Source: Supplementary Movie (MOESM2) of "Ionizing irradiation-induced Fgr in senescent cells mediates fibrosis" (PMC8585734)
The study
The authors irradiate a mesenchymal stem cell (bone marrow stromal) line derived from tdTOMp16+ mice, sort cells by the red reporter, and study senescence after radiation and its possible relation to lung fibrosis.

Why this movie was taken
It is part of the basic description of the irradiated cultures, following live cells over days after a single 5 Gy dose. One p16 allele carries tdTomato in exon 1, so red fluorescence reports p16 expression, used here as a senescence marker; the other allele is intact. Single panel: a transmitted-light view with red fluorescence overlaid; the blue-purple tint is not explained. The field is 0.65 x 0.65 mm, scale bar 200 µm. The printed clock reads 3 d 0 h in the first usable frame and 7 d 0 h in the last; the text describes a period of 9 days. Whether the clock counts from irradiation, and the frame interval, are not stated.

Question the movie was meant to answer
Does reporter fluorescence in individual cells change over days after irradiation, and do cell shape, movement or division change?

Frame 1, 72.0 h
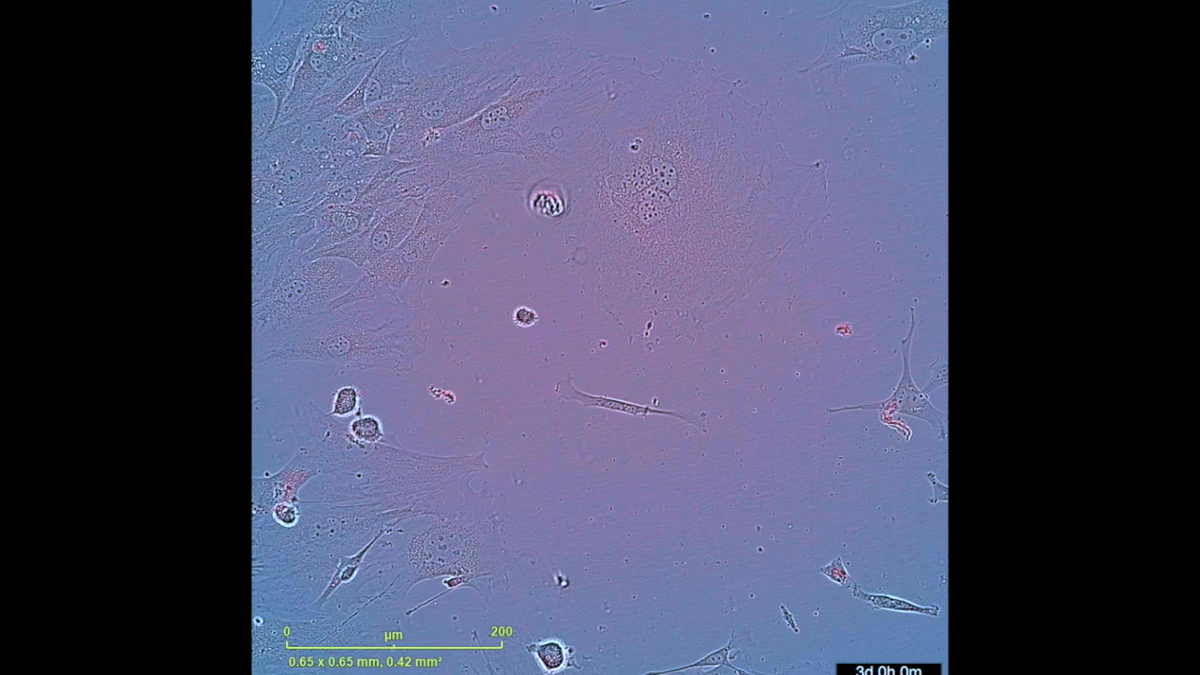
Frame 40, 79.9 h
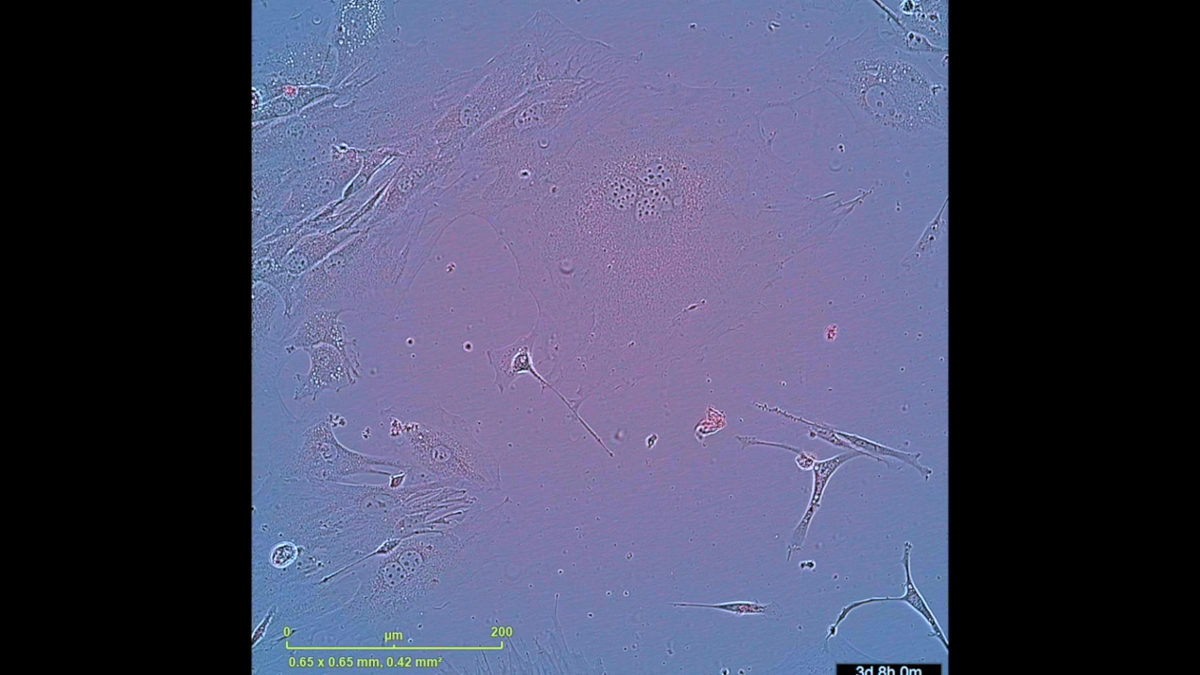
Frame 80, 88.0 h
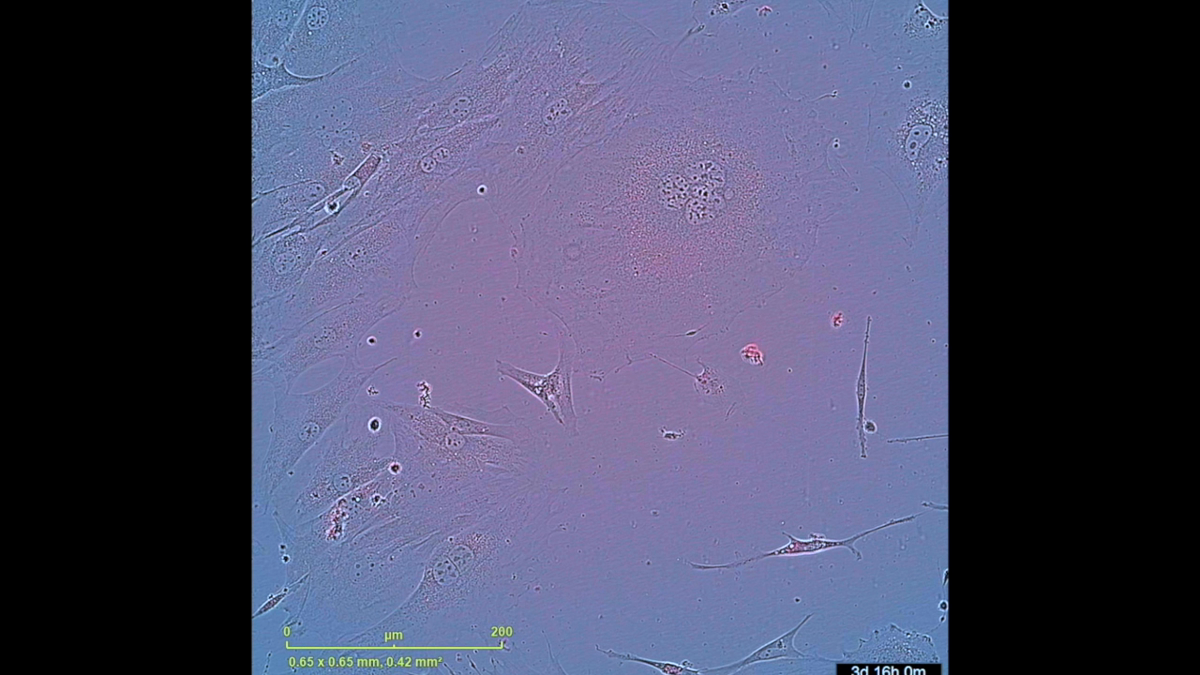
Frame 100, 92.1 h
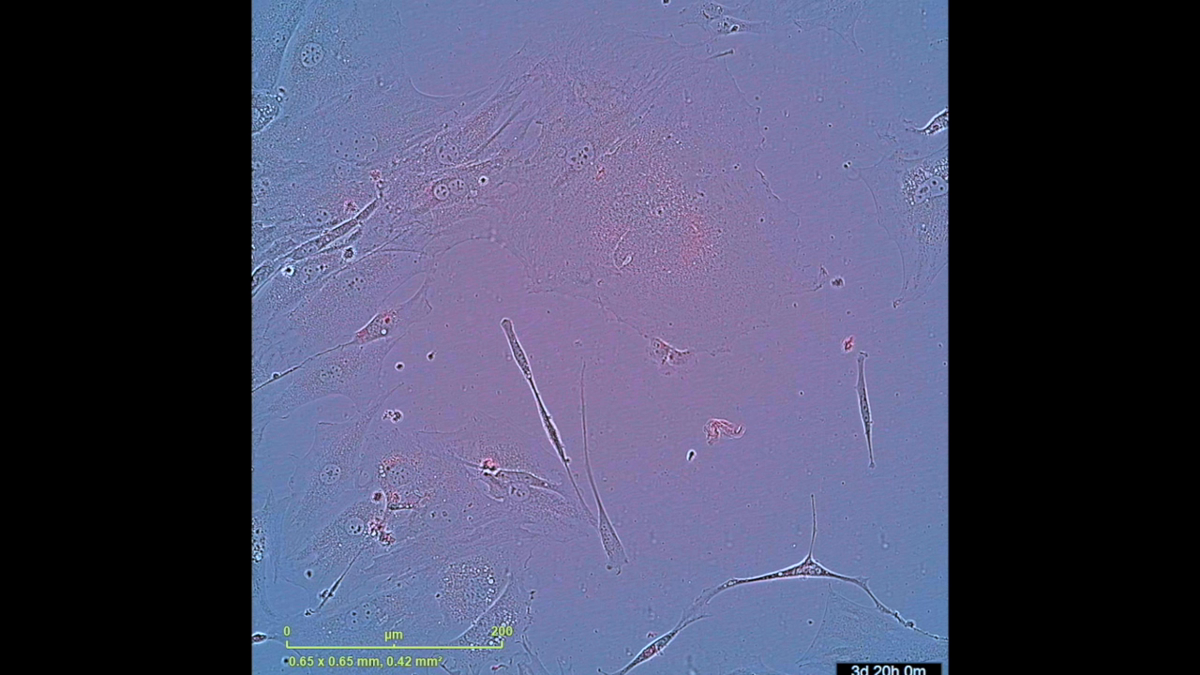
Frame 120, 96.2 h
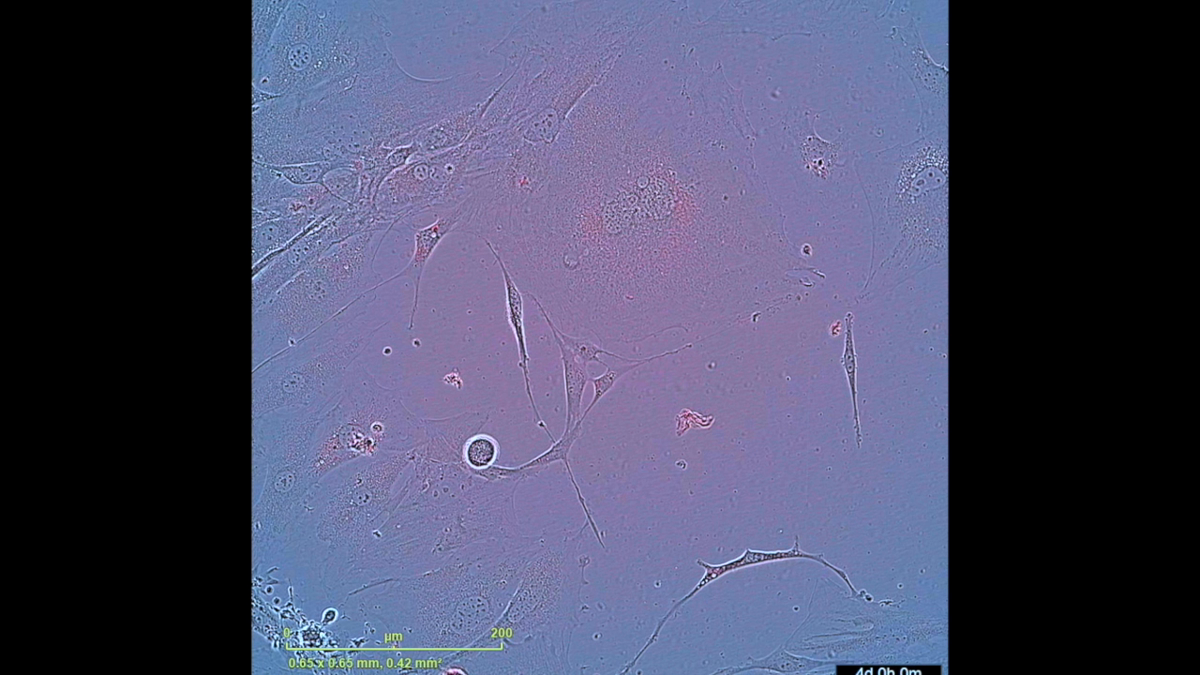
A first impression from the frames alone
One lineage may go from one nucleus to two and back to large single nuclei in about a day. The notes recorded this binucleate cell but not its origin or sequel. At 3 d 0 h one flat cell appears to have a single large nucleus. About two to four hours later (frame 14) the same site holds a contracted disc packed with phase-bright vesicles, the look other cells have just after rounding. By frame 28 a flat cell there has two clear nuclei, so cytokinesis probably failed on camera. The cell stays binucleate to about frame 80. At 3 d 20 h (frames 95-100) a vesicle-filled disc appears at that site again. By frames 136-149 neighbouring flat cells there show large single nuclei with many nucleoli. From other work, a binucleate cell can put both chromosome sets on one spindle and yield mononucleate polyploid daughters. If so, an irradiated cell that failed division cycled again within about 16 h instead of arresting, and its daughters no longer look abnormal by nuclear count. Identity across the 2 h gaps and the second division itself are inferred.

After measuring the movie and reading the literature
Failed division, then a two-nucleus cell divides again
In a movie of irradiated mouse marrow stromal cells, one cell that was left with two nuclei, apparently after a failed division, divided about 16 hours later into two cells with one large nucleus each, but this was the outcome in only one of the three two-nucleus cells that could be followed.

A cell that copies its chromosomes but fails to split keeps two nuclei. If it divides later, both chromosome sets can be pooled and each daughter gets one oversized nucleus. The first reader suspected this once in the movie. It is there, once: of three binucleate cells that could be followed, one did so. DNA content, the shared spindle and a role of radiation cannot be tested here: there is no DNA marker, no unirradiated movie and only one image every 2 h.

The cell has one large nucleus at 3d0h. At 3d4h it is a contracted disc full of vesicles with two small nascent nuclei and no furrow. Two touching nuclei are then visible in every image to 3d16h. At 3d18h both look like prophase; at 3d20h there are two vesicular discs with a border between them, and then two cells with one nucleus each. The reader saw one disc; the pair makes a second division firmer. The disc followed rounding in 2 of 2 other cells, although an automatic spot count detected it poorly.

Nuclei average 344 µm² in the binucleate cell and 708 µm² in its daughters, with spots rising from 6.6 to 16. After daughter L divided 18 h later, nuclei stayed at 649 µm². Neighbouring single nuclei measure 201 µm². This supports polyploid daughters, but it also narrows the story: the mother's nucleus was about 1,084 µm², so she was probably polyploid before the movie began. The reader's picture of a cell becoming abnormal on camera is not established.

The other two cells differ. A second cell rounded, failed to split and was binucleate from about 5d0h; about 18 h later a large round cell stood in its place and no daughters were seen. The other daughter, R, probably became binucleate at about 5d16h and stayed so for at least 28 h.

The red signal cannot classify the lineage, so nothing here contradicts the paper's statement that red cells do not divide. The parts of the paper I read, its supplement and Supplemental Figs. 2 and 3 do not mention binucleation or ploidy.

The route is known. In unirradiated mouse fibroblasts most genome doublings come from cytokinesis failure and roughly 30% of binucleate cells divide into mononuclear tetraploid cells; bleomycin and asbestos also produce binucleate cells. What is left is one well-followed example in a new setting. DNA content of sorted non-red cells at 0 and 5 Gy would show whether it matters.

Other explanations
1. Two overlapping nuclei already in f1: about 10%. The outline is one oval and f18 shows two nascent nuclei, but the image is soft. Its large area (1,084 µm²) keeps this open. The second half would stand.
2. Fusion or overlap with a neighbour: about 4%. Both nuclei appear together, matched and touching, after the disc, and stay so in every image to 3d16h.
3. The two discs at f98 are unrelated cells: about 4%. The binucleate cell is in place at f88 with no nucleus below it.
4. Late cytokinesis parting the two existing nuclei, with no new mitosis: about 5%. It predicts unchanged nuclei; prophase-like nuclei, fresh discs and doubled size speak against it.
5. The disc is a stress state: about 3%. It follows rounding in 2 of 2 cells.
6. Spontaneous cytokinesis failure in a serially passaged mouse stromal line, with no role for radiation: cannot be excluded, no 0 Gy movie. Unirradiated mouse fibroblasts do it.

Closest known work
Nearest, opened: PMC13147676, mouse embryonic fibroblasts without radiation: over 80% of genome doublings were cytokinesis failure and roughly 30% of binucleate cells divided to form mononuclear tetraploid cells. My 1 of 3 is compatible. Left as new: only the setting (irradiated p16-reporter marrow stromal line) and one lineage followed through further divisions.
PMC5355243 (opened): asbestos-made binucleate human cells divide bipolarly and often fail again, as R may.
PMC3343085 (opened): telomere damage or bleomycin gives binucleate cells; mononucleate 4N cells attributed to their division.
PMC554097 (opened): no tetraploidy checkpoint in primary human fibroblasts.
PMC2669054 (opened): multinucleation by acytokinetic division in sarcoma cells.
PMC2809090 (opened by word search only): per its abstract, replication-stress lesions cause cytokinesis failure and tetraploidy.
PMC8334289 (opened by word search, no match; abstract only): irradiated polyploid giant tumour cells proliferate again.

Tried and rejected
Against or useless for my reading: (a) only 1 of 3 followed binucleate cells divided; one probably rounded and did not divide, one stayed binucleate at least 28 h. (b) The mother's nucleus at f1 was larger than those of her granddaughters, and lineage nuclei were above neighbour size throughout, so the cell was probably abnormal before the movie. (c) The automatic bright-spot count barely separates discs from flat cells: 113 at f18 and f98 against 74-99; the f187 discs (87 and 98) and one f98 disc (68) are not above background; the control disc 86 against 70-82. (d) Red excess does not separate the lineage from empty field, nor clearly the giant red cell. (e) 3 of 11 neighbour fits missed the nucleus and were dropped. (f) The flat top-right cell stays vesicle-rich for f1-148 without rounding, so vesicles alone do not show mitosis.

